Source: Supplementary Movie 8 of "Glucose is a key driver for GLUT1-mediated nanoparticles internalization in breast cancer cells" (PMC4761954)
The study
The authors make cobalt ferrite nanoparticles (about 27 nm) coated with glucose or its fluorescent analogue 2-NBDG, give them to two cultured human breast cancer cell lines, MCF7 (epithelial-like) and MDA-MB-231 (mesenchymal-like), and measure uptake. They also focus an infrared laser on cells to test local heating.

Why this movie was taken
It belongs to the laser heating tests. It shows an MDA-MB-231 cell, in a co-culture environment, that was given no nanoparticles. A continuous-wave 1064 nm laser is focused on the cell through a 60X water immersion objective. The image is a single greyscale panel with no fluorescent marker; an infrared filter keeps laser light out of the camera. The laser power on the sample is printed at lower left: 5 mW in the first frame, 15 mW (the maximum used) in the last. A clock is printed at upper left, starting at 00:00; its digits overlap in the last frame, at about 5 min. Scale bar 5 µm.

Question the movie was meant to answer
What, if anything, does the laser beam alone do to a cell without nanoparticles as power is raised?

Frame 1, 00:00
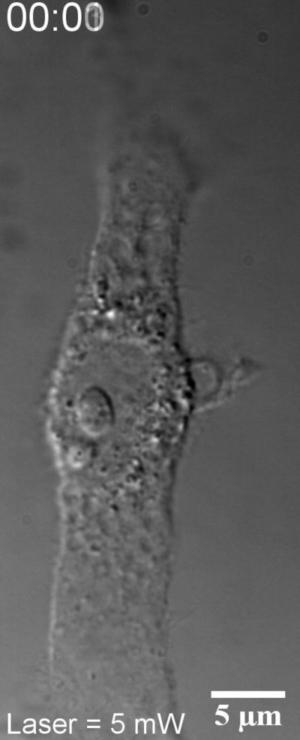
This MDA-MB-231 cell is spread and elongated, as expected of a mesenchymal-like line, in which actin and adhesions to the substrate normally hold the cell stretched against cortical tension. Refractive-index differences give the contrast. The smooth central region is the nucleus, holding one large oval nucleolus, the site of ribosome assembly, and it is flanked by dense granules that are probably lysosomes, endosomes, lipid droplets and mitochondria. Flatter, finely granular cytoplasm extends along both arms.

The experiment probes whether focused 1064 nm light alone harms this cell. Without nanoparticles, the main absorber is water, which absorbs weakly here; from optical-trapping work, milliwatts should warm the focus by only a fraction of a degree. The beam could also pull on refractile granules or cause photochemical damage. Overheating would probably appear as blebbing, vacuoles, nuclear shrinkage or retraction.

At 5 mW the cell looks intact: its margins are continuous, the nucleolus is sharply outlined, and the nucleus is neither shrunken nor fragmented. One flank already carries a thin process and a rounded, clear membrane protrusion, perhaps a bleb or a looped membrane fold. Since it is present at time zero, it cannot by itself be counted as a response to higher power. A single frame cannot show whether organelles are moving, and the filtered beam's position is not visible.

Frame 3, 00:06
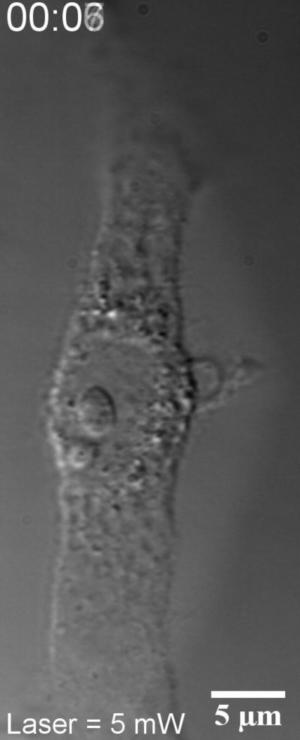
The cell holds its shape through these first six seconds at 5 mW, with no visible sign of heat or light injury. The nucleolus keeps its oval outline, the nucleus is neither swollen nor shrunken, and both arms stay extended, so adhesion and cortical tension still appear balanced. The rounded side protrusion and its thin process also persist at about the same size, unlike a growing bleb, although six seconds is too short to rule out a stable bleb or a membrane fold.

The margins, nucleolus and side process shift together by a fraction of a micrometre, which points to stage movement rather than crawling or contraction. Small differences among the perinuclear granules could be ordinary jostling or motor-driven transport, but a slight focus change could produce them too. No granules gather at one point as strong optical trapping might cause. Slower photochemical damage could still be developing unseen.

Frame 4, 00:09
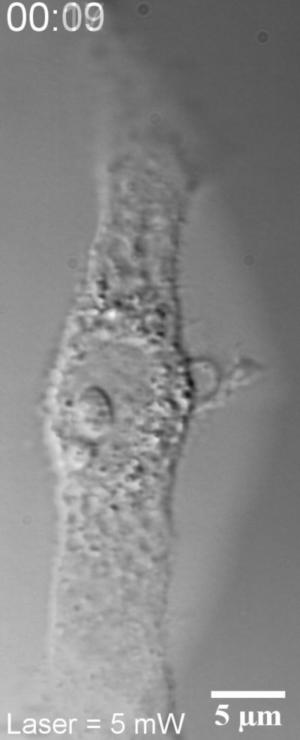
The cell remains stable at 5 mW over these three seconds. The granules in the lower arm keep their spacing to one another and to the cell edge, all shifting together by only about 0.15 µm, so I see neither cytoplasmic flow nor a directed run along microtubules there. Over such a short time the cytoskeletal mesh is probably caging these organelles, with any Brownian jiggling too small to resolve. A small ring-shaped body in this arm stands out more now, but a trace of it was already there, so it is not evidence of a heat-induced vacuole.

The nucleolus, nuclear outline and rounded side protrusion are also unchanged, and the arm has not thinned or pulled back. The cell and the empty medium brighten together, which points to a lighting or camera change rather than a change in cell density. Nine seconds at the lowest power thus gives no visible acute injury, though slower stress cannot be excluded.

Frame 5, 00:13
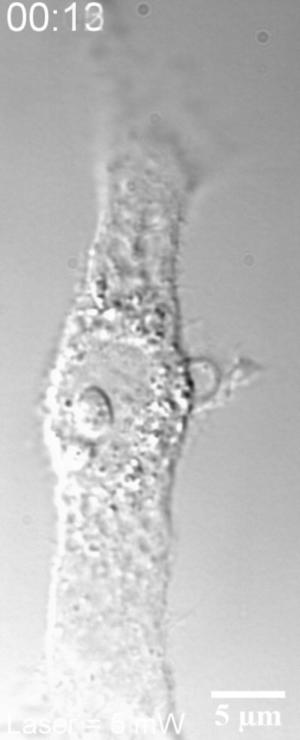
The cell remains stretched and intact, with no visible beam injury by 13 seconds. The nucleolus stays oval, and the perinuclear granules are neither dispersed nor pulled to one point. The rounded side protrusion keeps its size, which further weakens the idea of an expanding bleb, since blebs in other cells usually grow and retract within tens of seconds to a few minutes.

A fine process about 2 µm long now stands out beside the lower arm. It could be a filopodium, in which bundled actin pushes out the membrane, or a retraction fibre left attached to the substrate. A faint trace of it was already there at 00:00, so it has become easier to see rather than grown. The broad pale wedge that lay beside the cell was not a retracting lamella either: its edge crossed cell-free medium as the whole field brightened, while the cell margin and side process stayed in place. An optical filter sliding out of the light path would probably do this, and would soon let laser light reach the camera. The power label is too washed out to confirm a change.

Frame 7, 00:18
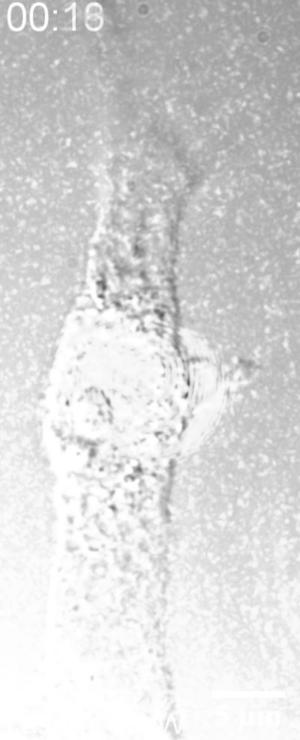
The cell itself probably did not change in these five seconds; what appears is laser light reaching the camera, most likely because the infrared filter has just been moved aside. The roughly 10 µm bright patch over the nucleus spills past the plasma membrane into the medium and carries concentric fringes, while fine speckle covers the cell-free medium too. Coherent light would do this, whereas a swelling nucleus or a giant bleb would displace the cell margin and nearby organelles. Instead, the dark edge beside the nucleus, the granules just above it and both arms stay in place, and parts of the nucleolar rim still show where they were. Companion recordings from this study show the same fringes and speckle whenever the beam is left unfiltered.

The patch suggests that the beam is aimed at the nuclear region, although the actual focus should be much smaller than this halo. The glare reveals the beam rather than proving that it has just been switched on. The rounded side protrusion was unchanged until the glare hid it, so I cannot say that it burst or retracted. Nuclear and perinuclear injury cannot be judged here, and the power label is unreadable.

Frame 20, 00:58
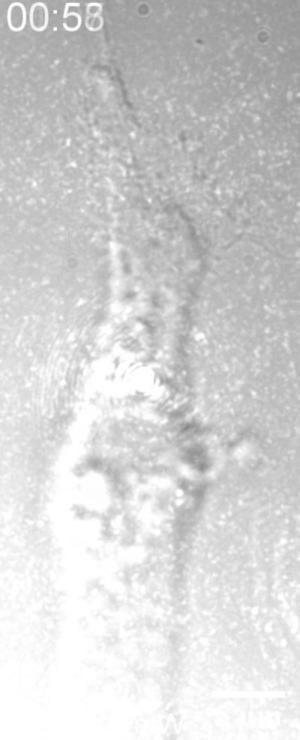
The cell keeps its structure through about 15 s of laser light over the nucleus and a further 25 s beside it, with no visible injury. By 00:34 the stage has carried the cell about 6 µm, nucleus, granules and protrusion together, while the glare stayed put. The beam now sits among the granules where the nucleus meets the upper arm. This uncovers an oval nucleolus, sharply rimmed by 00:46, and the rounded side protrusion at its earlier size, so the protrusion had only been hidden. This argues against acute nuclear collapse or an expanding bleb, but not against molecular damage.

The later blurring is a focus change: the bright blob where the nucleolus sat is not a new vacuole. The thin upper arm sharpens instead, probably because focus is now nearer the substrate, showing a tapering, still-extended arm with a fine lateral process, perhaps a filopodium or retraction fibre. Its appearance is not evidence of growth.

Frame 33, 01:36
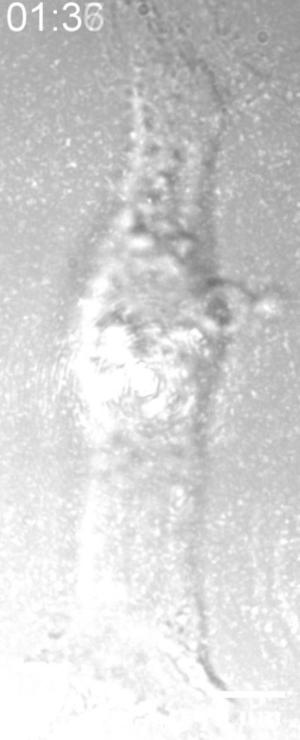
The cell has come through another 38 seconds without visible retraction, blebbing or collapse, although the beam crosses several parts of it. Stage movement first carries the nucleus about 3 µm farther from the beam, leaving light on the upper arm, then brings the cell back past it, so that the glare passes over the nuclear flank before settling near the nucleolus, at the nucleus's lower-arm side. The cell also fades and re-forms partway through. This is a change of focus: the image of the whole cell softens and returns with the same architecture, whereas a lysed cell would not regain its margins and organelles.

The bend in the upper arm, the perinuclear granules and the side process end about 10 µm further along the cell's long axis relative to the beam, with bend and process still about 14 µm apart. Migration or contraction would change these spacings.

The side process keeps its thin stalk, knob and rounded body at its base, making a transient bleb still less likely. The lower arm remains extended and meets a flared, granular region newly in view, either this cell's lamella or a neighbour. Glare hides fine detail at the nucleus, and the power label remains unreadable, so this tolerance cannot be tied to a dose.

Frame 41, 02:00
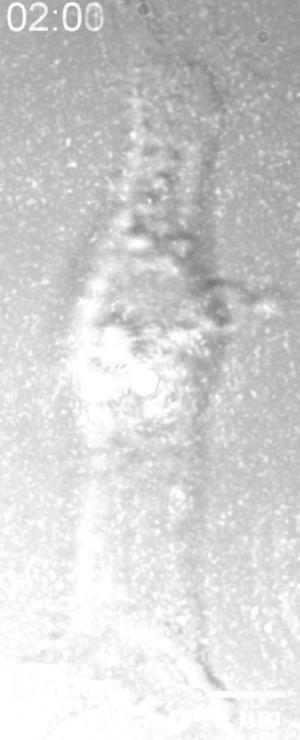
The cell tolerates another 24 seconds of light on the nuclear region without visible retraction, blebbing or collapse. The stage now stays still, so the same part of the cell remains beneath the glare, making this a cleaner test than the earlier intervals. The large granules between nucleus and upper arm keep their arrangement and do not drift toward the beam, so any optical pull is probably too weak or too local to overcome cytoskeletal caging. The ring-shaped body in the lower arm also stays put without enlarging.

Both arm margins and the thin side process soften late in the interval but do not move inward. Together this suggests focus drift rather than loss of adhesion or membrane. The roughly 2 µm disc in the glare becomes more evenly bright without growing; saturated light or defocus explains this better than a vapour bubble or swelling vacuole. The nucleolus beneath cannot be judged, and slower molecular damage remains possible.

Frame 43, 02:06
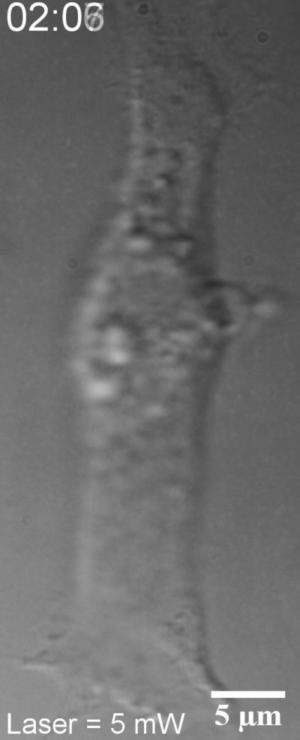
The cell comes out of the glare intact. This is the first clear look at the region beside the nucleolus where the beam had rested for about half a minute, after some 105 s of visible laser light on one part of the cell or another. No cavity, bubble or collapsed nucleus remains where the roughly 2 µm disc sat, so the disc was laser light rather than a vacuole. The two bright bodies at the nuclear edge lie where bright patches and a dark rim already showed through the glare. Their spacing from each other and from the side loop matches the nucleolus and the granule cluster beside it at 00:00, so they are probably those two structures out of focus, not newly formed organelles.

Both arms remain stretched, and the side process keeps its stalk, knob and rounded base. The ring-shaped body in the lower arm is barely traceable, but softer focus explains this better than rupture.

The label, readable again just before the glare disappears, says 5 mW, so this tolerance probably belongs to the lowest power. Glare, speckle and the extra brightness of the whole field all vanish together, which fits the infrared filter being put back over the camera; the beam itself may well still be on the cell.

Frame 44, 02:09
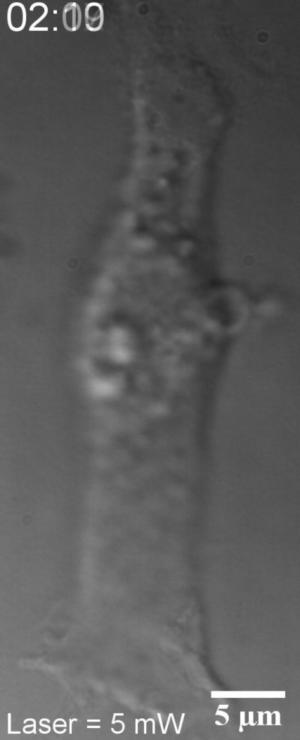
The cell remains stretched and structurally stable in the seconds after the glare disappeared, with no sign of delayed blebbing or retraction. The clear nuclear area keeps its outline, the granules at the base of the upper arm hold their arrangement, and the flared end of the lower arm stays spread, so adhesion still appears to balance cortical tension.

The bright body inside the nuclear edge becomes one smoother oval, about 2 to 3 µm long with a dark surround, which strengthens its reading as the defocused nucleolus. Its smoothing fits the last trace of laser glare leaving the image, together with soft focus, better than two organelles fusing.

The side protrusion shows a clearer ring without enlarging, again favouring a persistent membrane fold or stable bleb. Power still reads 5 mW, so higher doses remain untested here, and molecular stress would be invisible.

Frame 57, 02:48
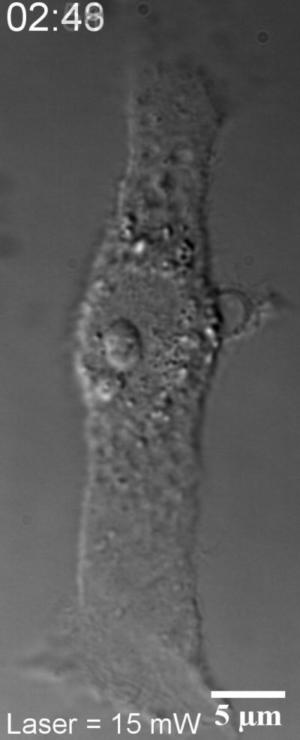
The cell shows no delayed structural damage from the 5 mW exposure. With focus restored by 02:22, the nucleolus is a sharply rimmed oval about 2 by 3 µm with internal texture, inside a smooth, unshrunken nucleus. This confirms that the bright oval at the nuclear edge was the defocused nucleolus. The perinuclear granules remain distinct and both arms stay extended. The side protrusion is now a thin-walled loop, as clear inside as the medium and free of organelles. That suits a stable bleb or a looped membrane fold, and it does not grow.

The label changes to 15 mW around 02:22 without any glare, but a hidden beam is not an absent one. In companion recordings from this study, cells labelled 15 mW and equally free of glare form a bubble at the beam site, bleb or retract, so the filter is probably just masking the light. The cell has stayed almost in place since the glare vanished, so the beam probably still points about 3 µm from the nucleolar centre, and the real test of higher power likely begins here.

From then to 02:48, the granules hardly move. Tight cytoskeletal caging or slow transport in a cool sample could explain this, but such stillness does not by itself demonstrate health.

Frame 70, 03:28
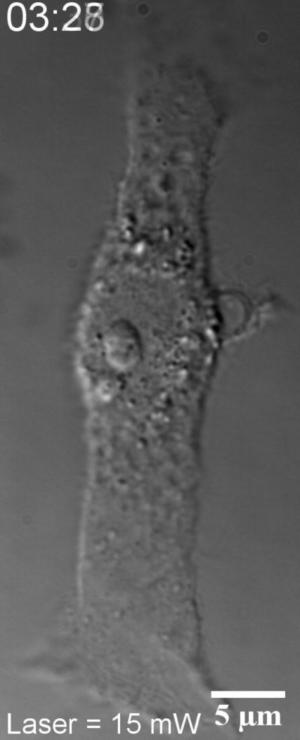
The cell shows no visible response over these 40 seconds labelled 15 mW. The nucleolus keeps its rim and internal texture, the nucleus does not shrink, the looped side protrusion does not inflate, and both arms stay spread. The beam is probably on but hidden by the filter, aimed where the glare last sat beside the nucleolus; the image itself cannot confirm this.

The stillness itself is notable. Even the small granules beside the nucleus stay within about 0.1 µm of their places since 02:28, and the flared end of the lower arm shows no clear ruffling. In living fibroblasts, vesicles alternate local jiggling with short directed bursts near 0.5 µm per second (PMC6125338). In living MDA-MB-231 cells, moving round bodies make the cytoplasm especially active, and some activity persists even when ATP is depleted (PMC11530848). Tight caging or cooling remains possible, but a cell already dead or fixed would look like this too. Preserved architecture therefore argues against gross heating, boiling or lysis, but does not prove continued viability.

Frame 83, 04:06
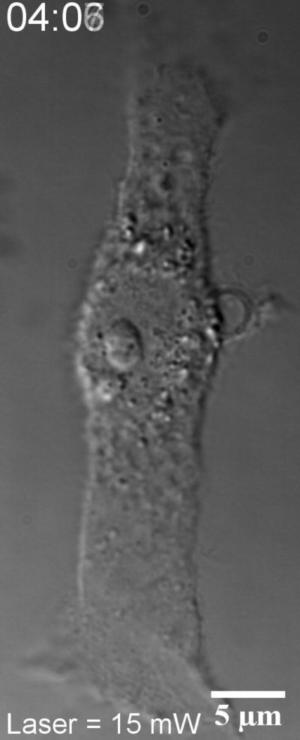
The cell shows no visible response through another 38 seconds, bringing the time labelled 15 mW to about 1 min 45 s. The nucleolus keeps its rim, its internal dark spots and the small dark granule at its side, so the nucleus has neither shrunk nor rotated. The looped protrusion keeps its diameter, and both arms stay spread.

The perinuclear granules still occupy the same positions relative to one another, to within about 0.1 µm. The overlapping clock digits suggest blended frames, which could smear rapid jiggling but would not hide transport over tens of seconds. As the stillness lengthens, chance pauses in motor-driven traffic become less likely. Caging, cooling or low ATP should also leave some slow wandering, so a dead or fixed cell becomes a serious possibility. It was just as still in its first seconds, before any glare was seen, so nothing suggests that the higher power stopped it.

If the hidden beam is still aimed beside the nucleolus, as is likely, this argues against gross thermal damage at 15 mW. Heat-shock signalling or nucleolar stress, which in other cells often develops over many minutes, would not be expected to show yet.

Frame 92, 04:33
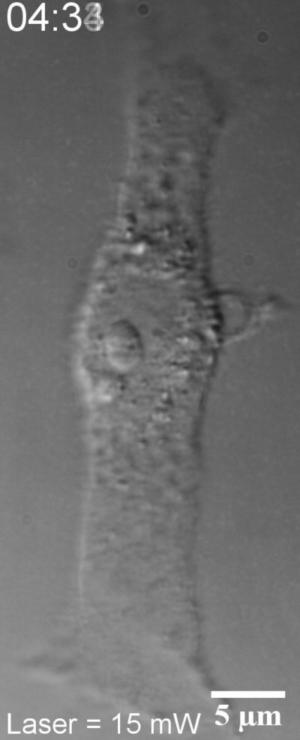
The cell shows no visible injury through about 04:25, roughly two minutes into the period labelled 15 mW. The nucleolus keeps its rim and internal dark spots, the looped protrusion does not inflate, and both arms stay extended. Organelles have wandered by only about 0.03 µm on average since 02:28. Slight drift and focus flicker of the whole cell continue, so this is not a repeated image; the stillness belongs to the cell. That is unusually still for living cytoplasm and makes a dead or fixed cell a strong candidate.

From about 04:28 the granules, nucleolar spots and lower-arm texture smear together into sideways streaks. The whole cell rocks by about half a micrometre and then returns to place, as a jolt to the microscope would cause, whereas dissolving organelles or lysis would not move nucleus and cytoplasm alike and spare the outline. The nucleolus stays about 2 by 3 µm and the protrusion stays attached, arguing against collapse. By 04:33 the whole field begins to brighten, probably because the filter is being handled. Fine damage cannot be judged in this last stretch.

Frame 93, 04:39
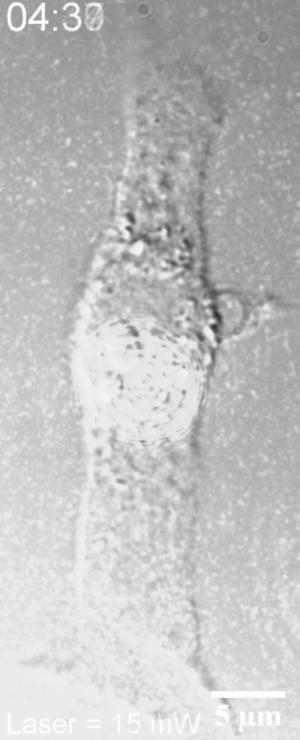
The beam is now visibly on the cell, which shows no immediate collapse, blebbing or retraction. A fringed patch of laser light about 8 to 9 µm wide covers the nucleolus and the nucleus's lower-arm side, centred about 3 µm from the nucleolus, where the glare sat at 02:00. The whole field brightens with it, so the filter has probably been moved aside again to check the aim. The beam was therefore probably on this spot during the preceding two minutes labelled 15 mW as well.

Dark fragments at the patch's upper edge match the earlier nucleolar rim, so the nucleolus has probably stayed in place. The other specks follow the fringe arcs, so they need not be a fragmenting nucleus. Outside the glare, the granules at the upper-arm base and beside the looped protrusion are crisp again in their old positions, confirming that the streaking was not lysis. The loop has not inflated.

The label still reads 15 mW, but the speckle in the medium is no stronger than in the earlier exposure that ended labelled 5 mW, so the power may be low while the filter is out. Even at 15 mW, water should warm by only a fraction of a degree: about 2 °C per 100 mW was measured in a comparable trap (PMC5700206).

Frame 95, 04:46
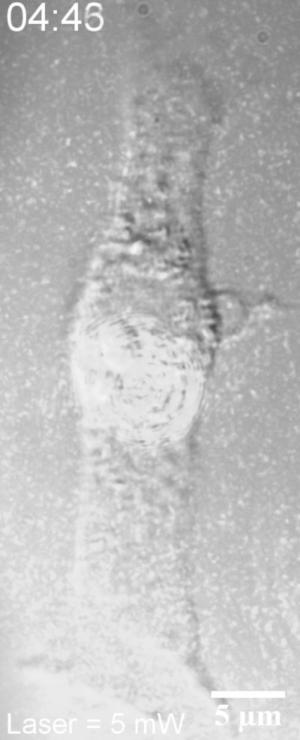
The cell holds its structure through another seven seconds under the beam, with no visible blebbing, retraction or collapse. The granules at the base of the upper arm stay in place, with no drift toward the beam, the looped protrusion keeps its diameter and both arms stay extended. The dark fragments that probably belong to the nucleolar rim also remain within the glare.

By 04:46 the granules and the cell edge beside the loop have smeared sideways, as they did near 04:30. Organelles across the cell blur together without moving apart, which fits a jolt to the microscope or blended frames better than cytoskeletal breakdown.

The label now reads 5 mW, although the glare keeps its size and place. Saturated glare cannot report power, but the unsaturated speckle in the medium has also kept its strength since 04:39. So there is no sign that the power fell during these seconds; more probably it was low throughout, and the label changed late. This interval then shows where the beam lands, while tolerance of 15 mW has to be judged from the filtered period before it.

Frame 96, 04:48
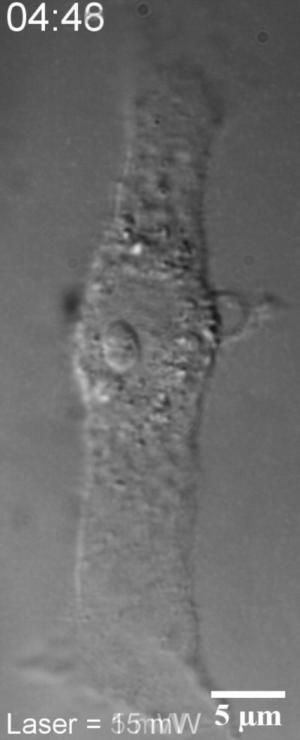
The irradiated region emerges structurally intact after roughly ten seconds of visible beam. The nucleolus still has its oval rim, internal dark spots and the small granule at its side, and the surrounding nucleus has not shrunk or ruptured. The rim and a dark granule just below it lie where dark fragments showed through the glare, supporting the idea that these structures stayed in place. Neither a bubble nor organelles pulled to one point remain, so any heating or optical force was too weak to disrupt them visibly. The looped protrusion and both arms are also unchanged, and the granules' return to sharpness argues against cytoskeletal breakdown.

A soft dark spot appears beside the nuclear flank. It arrives abruptly, just as the filter seems to be put back, and fainter soft smudges appear in the cell-free medium with it, so it is probably out-of-focus dirt on the optics rather than a bleb, which should look clear with a thin rim.

The label overlays 5 and 15 mW, as it would if the power were raised again once the filter was back.

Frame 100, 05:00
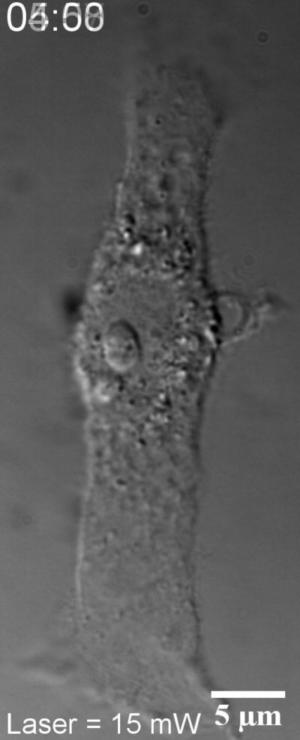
The cell ends the movie structurally unchanged, with no delayed blebbing, retraction or nuclear collapse in the 12 seconds after the glare disappeared. The nucleolus keeps its rim, internal dark spots and neighbouring granule. The perinuclear granules hold their arrangement, the looped protrusion does not inflate, and both arms remain spread. Granules and margins look crisper than at 04:48, but all at once and without moving, which suggests a cleaner image rather than condensing cytoplasm. The soft dark spot beside the nuclear flank neither grows nor moves, again unlike a bleb.

The label reads 15 mW without glare, so the beam is probably on again behind the filter. At labelled 15 mW, companion cells that probably carry nanoparticles formed a bubble at the beam site, blebbed or drew in an arm; none of that happens here. Weak water absorption without an added absorber would explain the difference.

The persistent stillness leaves viability unproven: if the cell was already dead or fixed, it could not have blebbed or retracted actively, though boiling would still have shown. Molecular stress or later death cannot be excluded.

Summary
This MDA-MB-231 cell keeps its elongated shape for five minutes. In such cells, actin and substrate adhesions normally balance cortical tension; heat injury would probably upset this balance through blebbing, retraction or nuclear shrinkage. None is visible.

Glare marks the beam only when the infrared filter seems to be out. From about 00:18 to shortly after 02:00, at probably 5 mW, the stage moves the cell beneath it: about 15 s over the nucleus, then the upper-arm base and arm, then from about 01:30 a spot some 3 µm from the nucleolar centre. The nucleolus, sharp again by 02:22, is an intact oval about 2 by 3 µm. The label then reads 15 mW until about 04:39 without glare, with the beam probably on but filtered. Glare returns at the same spot for about ten seconds from 04:37, with speckle no stronger than before, so the power was probably low. At 05:00 the nucleolus, main perinuclear granules, side loop and both arms match their 00:00 arrangement, apart from stage movement.

Without nanoparticles, water is probably the main absorber; at about 2 °C per 100 mW (PMC5700206), 15 mW would warm the focus by roughly 0.3 °C. Blurring and streaking came from focus changes and jolts rather than lysis.

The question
The beam alone caused no visible structural damage to this cell as power was raised. For low power the evidence is good: glare covers the cell at 00:18 and later frames, yet it is sharply intact from 02:22. For 15 mW it is fairly good but indirect: frames from 02:48 to 04:25 show unchanged structure under that label, and the glare at 04:39 shows that the aim had not moved. Companion recordings, probably of nanoparticle-loaded cells, show a bubble, blebs or arm retraction at labelled 15 mW with the glare equally hidden, so missing glare does not mean a missing beam. The main weakness is that this cell hardly moves at all, so it may not have been alive to respond. Temperature, viability and molecular stress were not measured, and this is one cell without an unirradiated control or later follow-up.

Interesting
First, the cell is remarkably still. Between 02:28 and 04:25 organelles shift by about 0.03 µm on average and no tracked patch by more than 0.1 µm, and they are as still in the first seconds, so nothing suggests that the laser stopped them. Living MDA-MB-231 cells keep some organelle activity even when ATP is depleted (PMC11530848), so a dead or fixed cell is a strong candidate; caging or cooling is less likely. I am sure of the stillness, not of its cause. Viability and mitochondrial-potential dyes, with raw high-speed imaging before and during the beam, would test it.

Second, the organelle-free side loop, about 2 µm wide, persists with its thin process. It could be a stable bleb, a membrane fold or part of a retraction fibre. Its persistence is clear, its identity is not. Membrane and actin labels in three dimensions would separate these, and blebbistatin would test for contractility.

Third, the lower arm ends in a flared region, seen best at 02:09. It could be this cell's lamella or a neighbour in the co-culture, perhaps a contact that helps hold the arm out. I am unsure. Differently labelled cells and adhesion markers would show whether a boundary exists.

